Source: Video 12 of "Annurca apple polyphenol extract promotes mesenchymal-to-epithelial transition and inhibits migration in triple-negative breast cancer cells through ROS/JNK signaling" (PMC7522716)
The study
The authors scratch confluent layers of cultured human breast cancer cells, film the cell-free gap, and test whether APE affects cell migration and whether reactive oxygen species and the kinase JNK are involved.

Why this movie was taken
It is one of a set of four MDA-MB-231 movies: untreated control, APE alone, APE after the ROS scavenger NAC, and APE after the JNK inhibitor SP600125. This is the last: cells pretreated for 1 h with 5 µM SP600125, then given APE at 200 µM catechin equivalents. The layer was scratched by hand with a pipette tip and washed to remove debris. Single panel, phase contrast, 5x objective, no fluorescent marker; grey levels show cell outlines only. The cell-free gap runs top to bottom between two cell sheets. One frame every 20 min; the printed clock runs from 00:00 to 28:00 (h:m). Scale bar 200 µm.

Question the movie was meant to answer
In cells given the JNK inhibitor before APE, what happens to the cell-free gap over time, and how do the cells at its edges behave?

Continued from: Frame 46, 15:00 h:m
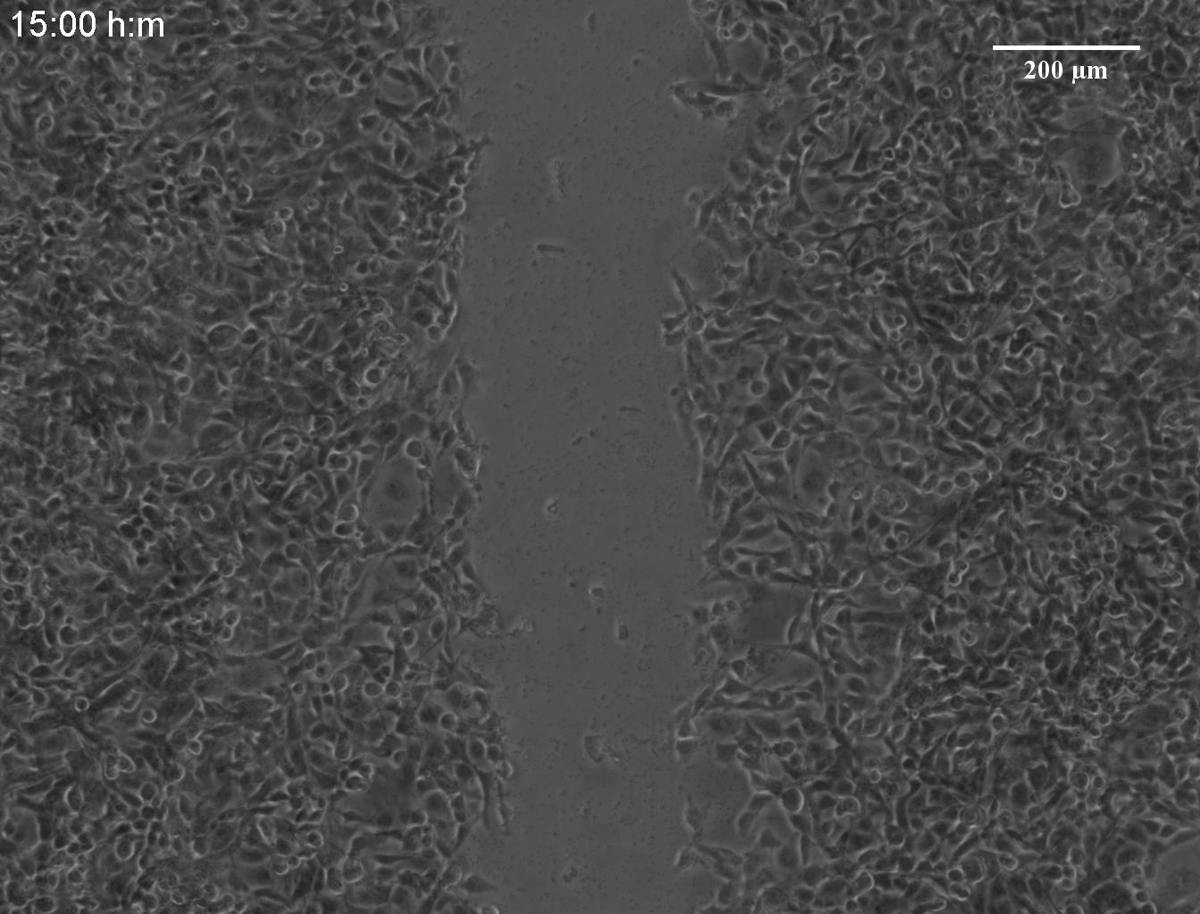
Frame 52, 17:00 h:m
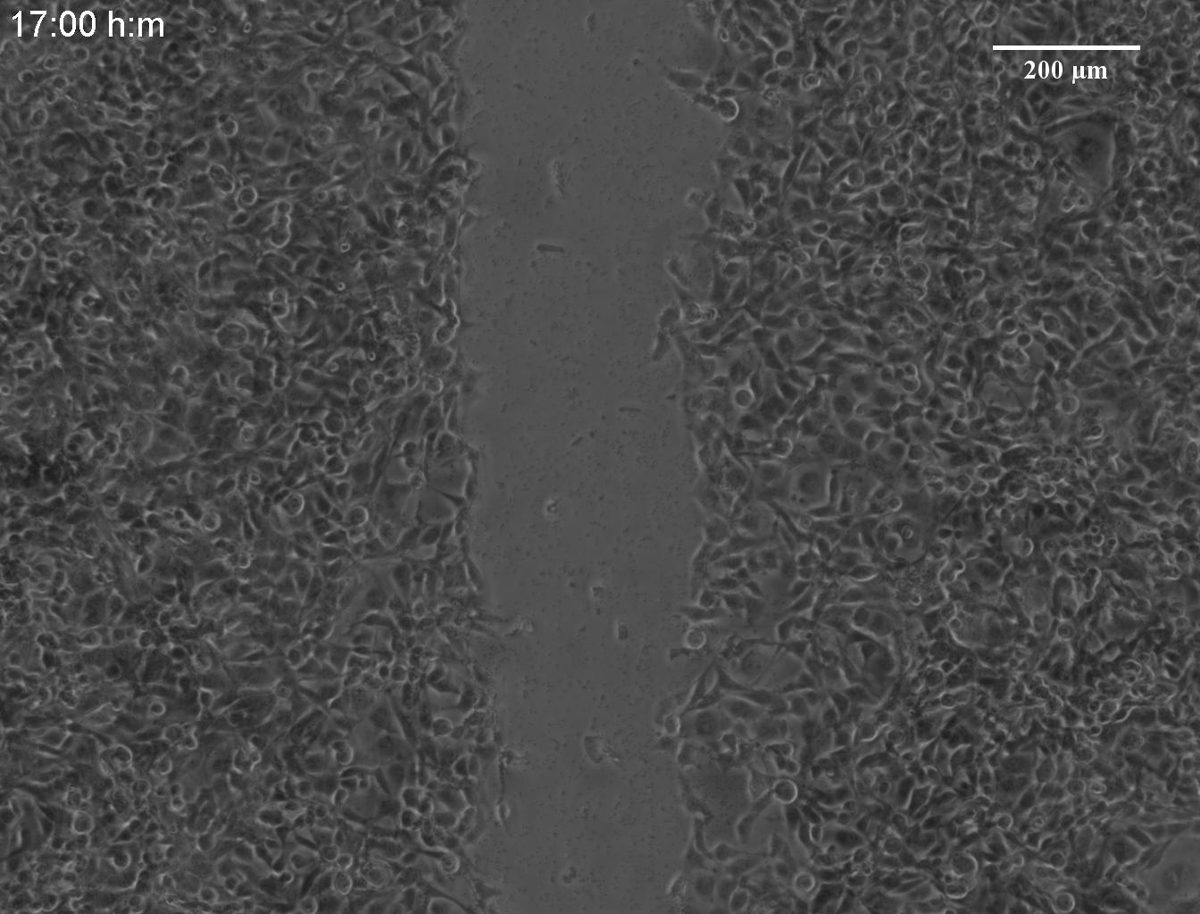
Both fronts have nearly stalled under SP600125 plus APE, yet the cells behind them remain motile. Most edges gain about 0–20 µm in two hours, leaving roughly 270–310 µm of bare substrate at mid-height. Edge cells still send out narrow processes, but these rarely become net travel. Beside an elongated leader on an upper margin, a cell rounds up by 16:20 and is still round at 17:00, losing its grip for mitosis or detachment.

Spindle cells keep using their traction inside the layer. They crowd into the smooth area behind one lower front, and a diagonal band of aligned cells deeper in that sheet disperses by about 16:00, another transient alignment. Large flat cells also change. One behind the opposite mid-edge narrows and by 17:00 is replaced by star-like processes, probably retraction or overlapping cells. Another, deep in the layer, becomes darker and angular, suggesting contraction.

A granular, bubbled body deep in the layer may be a dying cell, but widespread death is not evident, so cell loss alone is unlikely to explain the stall.

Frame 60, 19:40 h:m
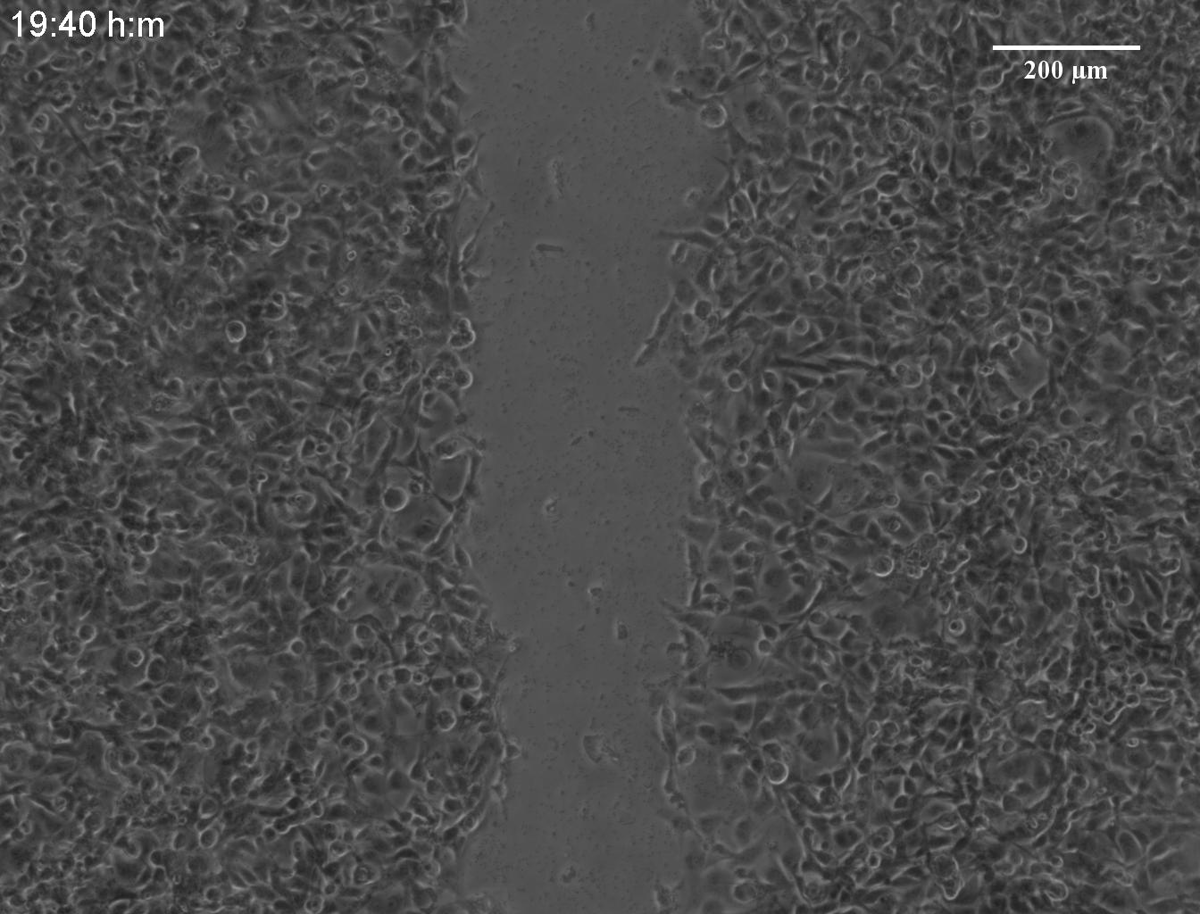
Net closure is still close to stalled under SP600125 plus APE, leaving roughly 280–290 µm bare at mid-height. Cells can still polarise: on the sheet that held the early smooth patch, a spindle cell stretches about 25 µm ahead along a slant, and higher up thin processes reach farther onto bare substrate. Most neighbours do not follow. Elsewhere elongated cells lie along the margin, where traction does little to carry the front inward.

Two readings from 17:00 need correcting: the star-like processes at mid-edge give way to a smooth, broad area by 18:20, and the deep angular cell regains a rounder outline, so neither showed lasting retraction. Very large, flat cells probably persist and change shape; the one at mid-edge again shows a dark centre.

The round cell on the upper margin has now stayed round for more than three hours. Beside the broad mid-edge cell of the opposite sheet, a second large cell rounds by 17:40 and stays round through 19:40. Neither yields visible daughters, which suits delayed mitosis or weak adhesion. Small granular clusters deep in one sheet may be dying cells, but the layer remains dense.

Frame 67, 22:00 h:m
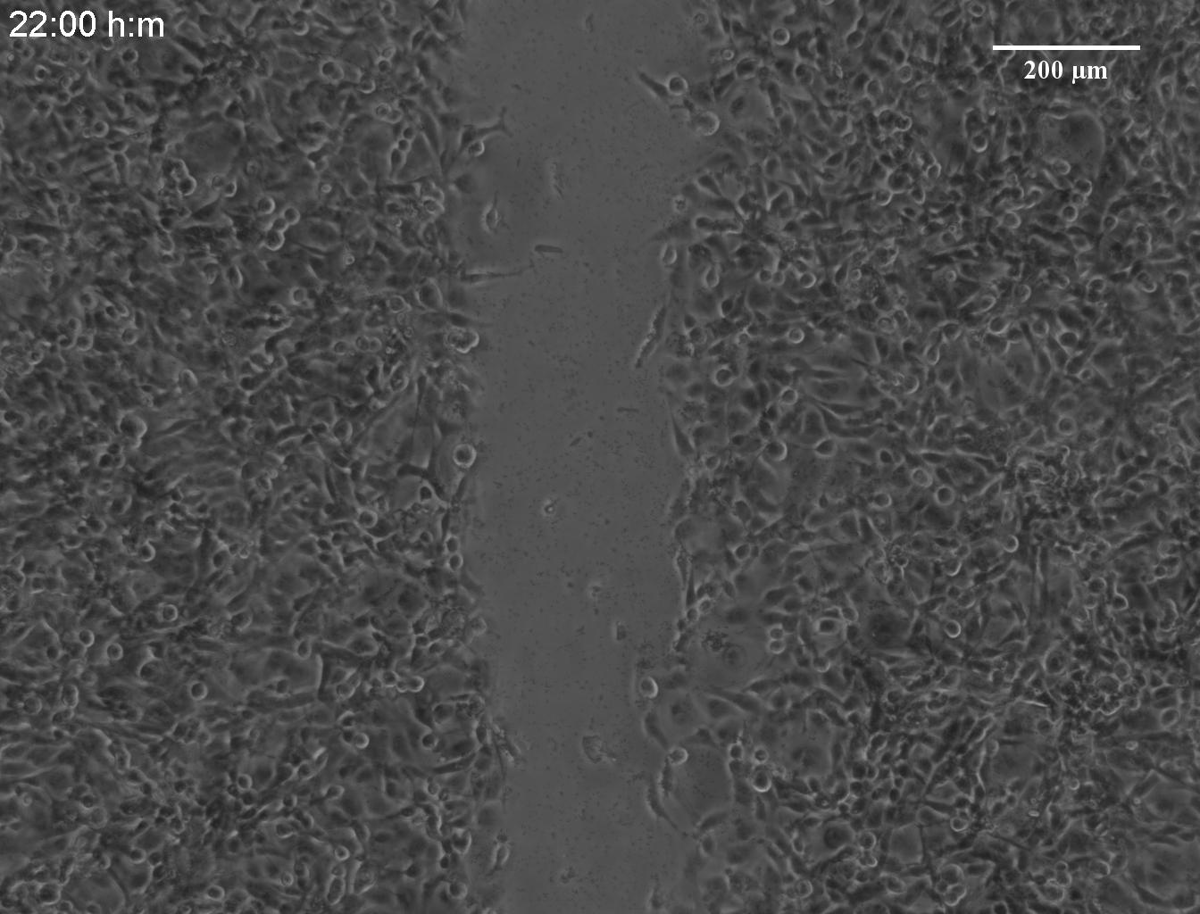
The gap narrows little, to about 255 µm at mid-height, and the sheet that held the early smooth patch supplies the narrowing: its margin gains roughly 10–25 µm, while the opposite margin gains nothing overall. The cells jump between 19:40 and 20:00. Similar jumps appear at that time in the APE-alone and NAC movies, so this is probably another pause in filming.

On the opposite upper margin, cells behave more individually. A spindle cell points straight across the gap and reaches roughly 50 µm past its neighbours, a branched cell stands slightly ahead of the edge, and a slender cell lets go of the edge by 21:40 and stands alone and compact at 22:00. This is the clearest single-cell breakaway so far.

Rounding still halts edge cells. The round cell on the smooth-patch sheet's upper margin is now round for over five hours, and a mid-edge cell opposite, round by 20:00, stays so.

Behind that mid-edge, the large round cell vanishes between 21:40 and 22:00, leaving granular debris across its place and part of the giant flat cell beside it. At least one of them has probably died, so a long arrest can end in breakdown.

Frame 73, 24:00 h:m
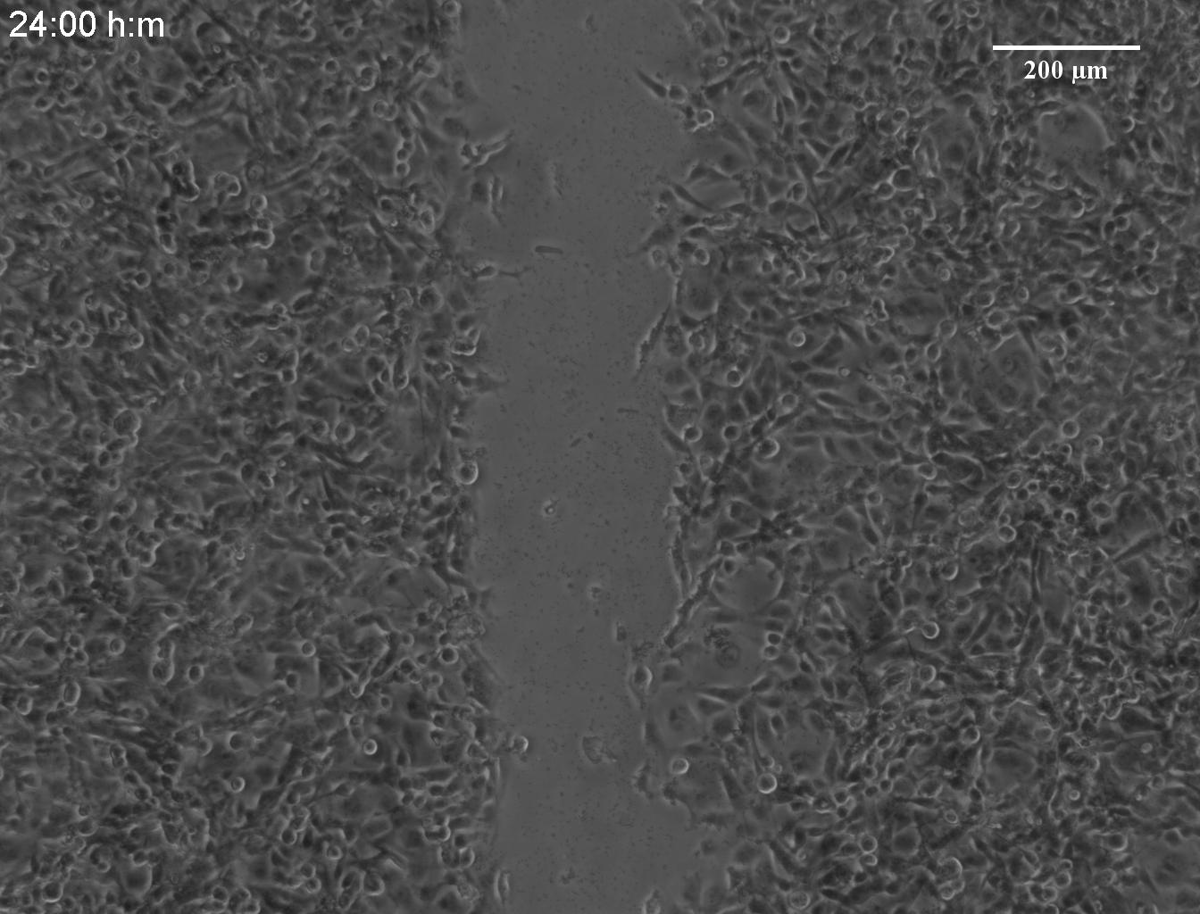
Net closure remains almost stalled under SP600125 plus APE, with about 250 µm still bare at mid-height, because local protrusion is not followed by the sheets. The spindle cell that pointed straight across the gap shows why: its tip gains nothing in two hours, and its body gathers up behind a thin forward process. The slender cell that broke away from the same margin hardly travels either, and a thin, flat cell reaches its side by about 23:20. The slanted spindle cell across the gap also stays put. Just above it, a stretch of margin does gain roughly 20–40 µm as pointed cells and a broad, flat cell spread onto substrate.

The long-rounded cell higher on that margin bulges and loses its outline by 22:40, and only ragged pieces are left at 23:00; a small bright body sits there afterwards. Disintegration, and so probably death, fits this better than a delayed division. Deep in the opposite sheet, a large cell becomes elongated and two-lobed by 23:20 and remains so at 24:00; slow cytokinesis is plausible, but one cell engulfing or overlying another could look alike.

Behind the lower front of the smooth-patch sheet, elongated cells align diagonally around large, flat cells, so motility continues within the layer.

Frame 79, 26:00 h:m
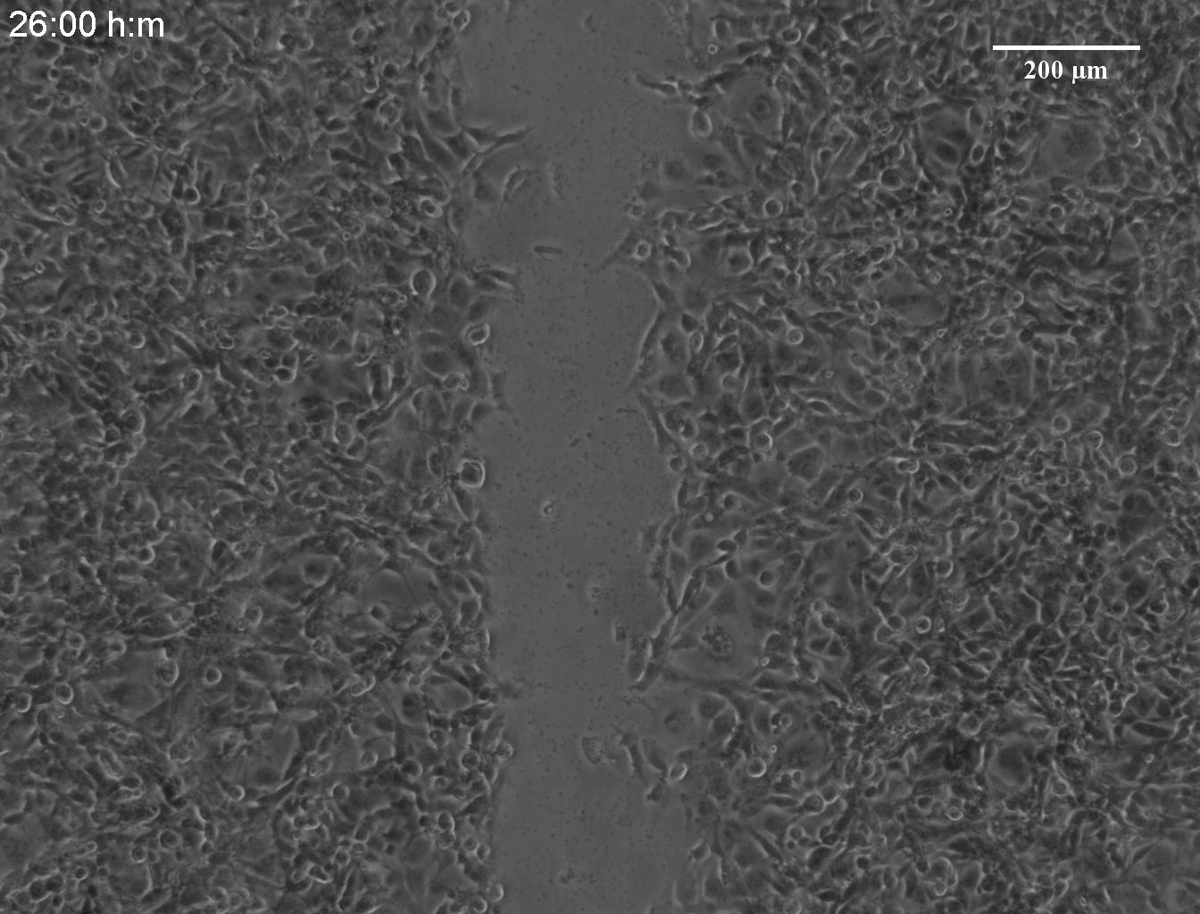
Under SP600125 plus APE, the cells now close the upper gap locally, mainly as followers fill in around earlier leaders. On the sheet that held the early smooth patch, neighbours join the slanted spindle cell in a continuous curved front, while a cell just above sends a thin process about 50 µm farther onto bare substrate. Across the gap, the branched cell broadens and extends, and the slender cell that had broken away is now bordered by spread neighbours. The old straight spindle's tip still gains nothing, but cells reach up beside it. Mid-gap is about 230 µm, narrowing to roughly 180 µm higher up.

Much of this change falls between 25:40 and 26:00, when cells throughout both sheets also exchange positions. A similar jump comes at that time in the NAC movie, so a filming break is likelier than sudden acceleration.

The large mid-edge cell of the opposite sheet, round by 20:00, remains round without clear daughters. Six hours favours arrested mitosis or poor adhesion over ordinary division. Both layers stay dense, so widespread cell loss still does not explain the slow closure.

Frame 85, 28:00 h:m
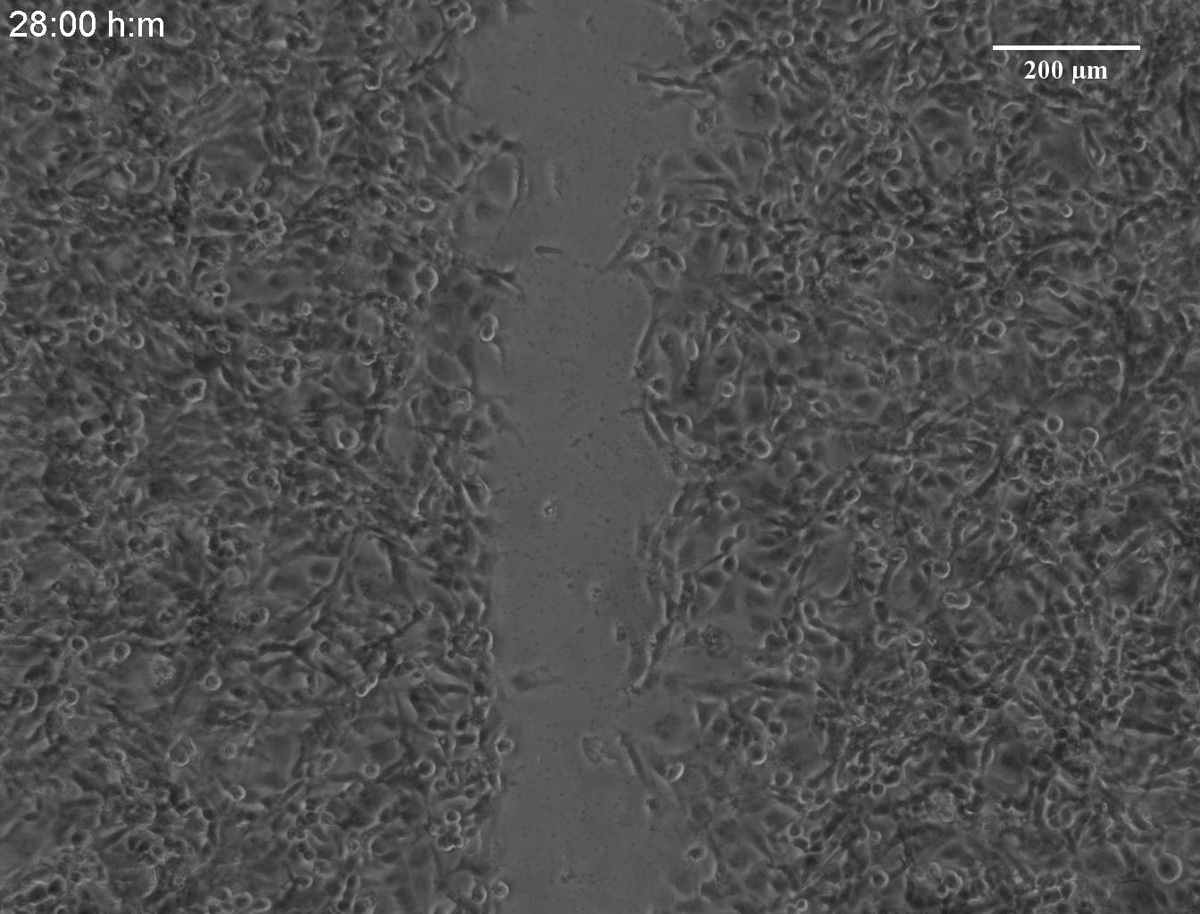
Over the last two hours, SP600125 plus APE-treated cells reshape their margins more than they advance them, with a typical gain of only a few µm per side, so the gap stays open at about 210 µm at mid-height. On the sheet opposite the early smooth patch, the branched upper cell pulls back its long process, and a slender cell now curves around the flat cell beside it, so its traction runs along the edge. Across the gap, followers thicken the curved upper front, and broad flat cells spread a little near the bottom.

The long-rounded mid-edge cell loses its bright outline by 27:20 and is a flattened, angular cell at 28:00, with no daughters seen, so permanent arrest or detachment no longer fits; delayed respreading does. Deep in the smooth-patch sheet, a two-lobed cell suggests division, while granular clusters may mark local death.

Overall, the cells covered about three-quarters of the original gap, mostly in the first half, and they remain motile. In the matching movies the untreated gap closes by about 25 h, while APE alone and NAC before APE also slow after about 10 h. Late slowing is therefore not peculiar to the JNK inhibitor.

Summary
MDA-MB-231 cells enter the gap mainly as loosely joined, ragged fronts. Edge cells extend thin margins, probably lamellipodia, and gain traction locally, while followers fill in behind them. Crowding may add an outward push. At 00:00 the packed sheets stand about 720 µm apart (median). By 03:20 the gap is roughly 575 µm and many cells have lengthened; by 09:20 it is about 370 µm, so two-thirds of all closure seen is done, and four-fifths by 14:00. Abrupt jumps just before 02:00, 20:00 and 26:00 recur at the same times in companion movies (the last in the NAC movie), so filming probably paused and rates across them are uncertain.

Closure then slows from about 37 µm/h in the first 10 h to about 8–10 µm/h, leaving a median 275 µm at 17:00 and about 180 µm at 28:00 (210 µm at mid-height). Cells remain motile, but many edge cells turn along the margin, retract or round up. Several round cells give way to pairs, so division probably continues. A few long-rounded cells break up late, yet both sheets stay dense, which argues against widespread cell loss.

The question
After SP600125 then APE, the gap narrows by about three-quarters but does not close in 28 h. Frames 00:00, 03:20 and 09:20 show the fast phase; 17:00 and 28:00 show slow, uneven progress. Edge cells protrude, elongate and advance as ragged attached fronts. The one clear breakaway, at about 21:40, travels little and is reached by neighbours; rounding and retraction cancel some gains.

The movie answers this descriptive question clearly, apart from exact rates. It does not show whether JNK mediates APE's effect. In the single matching fields, the untreated gap starts near 560 µm and closes by about 25 h. APE alone, NAC plus APE and SP600125 plus APE each close about 520–550 µm and all slow after about 10 h. Their percentages differ (about 55, 75 and 74%) largely because the APE-alone scratch began near 1,000 µm. On this evidence the inhibitor does not visibly restore untreated behaviour, but a decision needs matched scratch widths, replicate wounds, SP600125 alone and a measure of JNK activity.

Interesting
1. Very large, flat cells, some with a dark nucleus, lie behind both fronts (09:20, 28:00). One is already there at 00:00, and similar cells occur in the untreated and APE-alone movies, so they are probably a standing part of this culture rather than a product of SP600125. They could be polyploid or senescent, or simply well spread. Confidence is fairly high that they are single cells, low on cause. Nuclear and membrane stains, DNA content and senescence markers would test this.

2. Large cells that stay round for hours meet different fates. One behind a mid-edge gives way to debris by 22:00, one on an upper margin falls into ragged pieces at about 23:00, and one at mid-edge flattens again by 28:00. Arrested mitosis is possible: in HeLa cells SP600125 causes mitotic arrest and later apoptosis, with most effects shown at 20 µM over 48 h (PMC5123282), against 5 µM here. APE toxicity or weak adhesion could do the same. Confidence is moderate for the fates, low for the cause. Live histone imaging, a death marker and JNK knockdown would separate these.

3. Closure slows while cells inside the layer keep moving, including a transient star-like focus (about 12:20–14:00). The same slowing in both other APE-treated movies, but not in the untreated one before its gap nears closing, points toward APE rather than the inhibitor. Edge polarity may fail to persist, or crowding pressure may fall. Confidence is high for the slowing, low for the cause. Single-cell tracking, traction force microscopy, a proliferation block and fresh medium at 10 h would help.

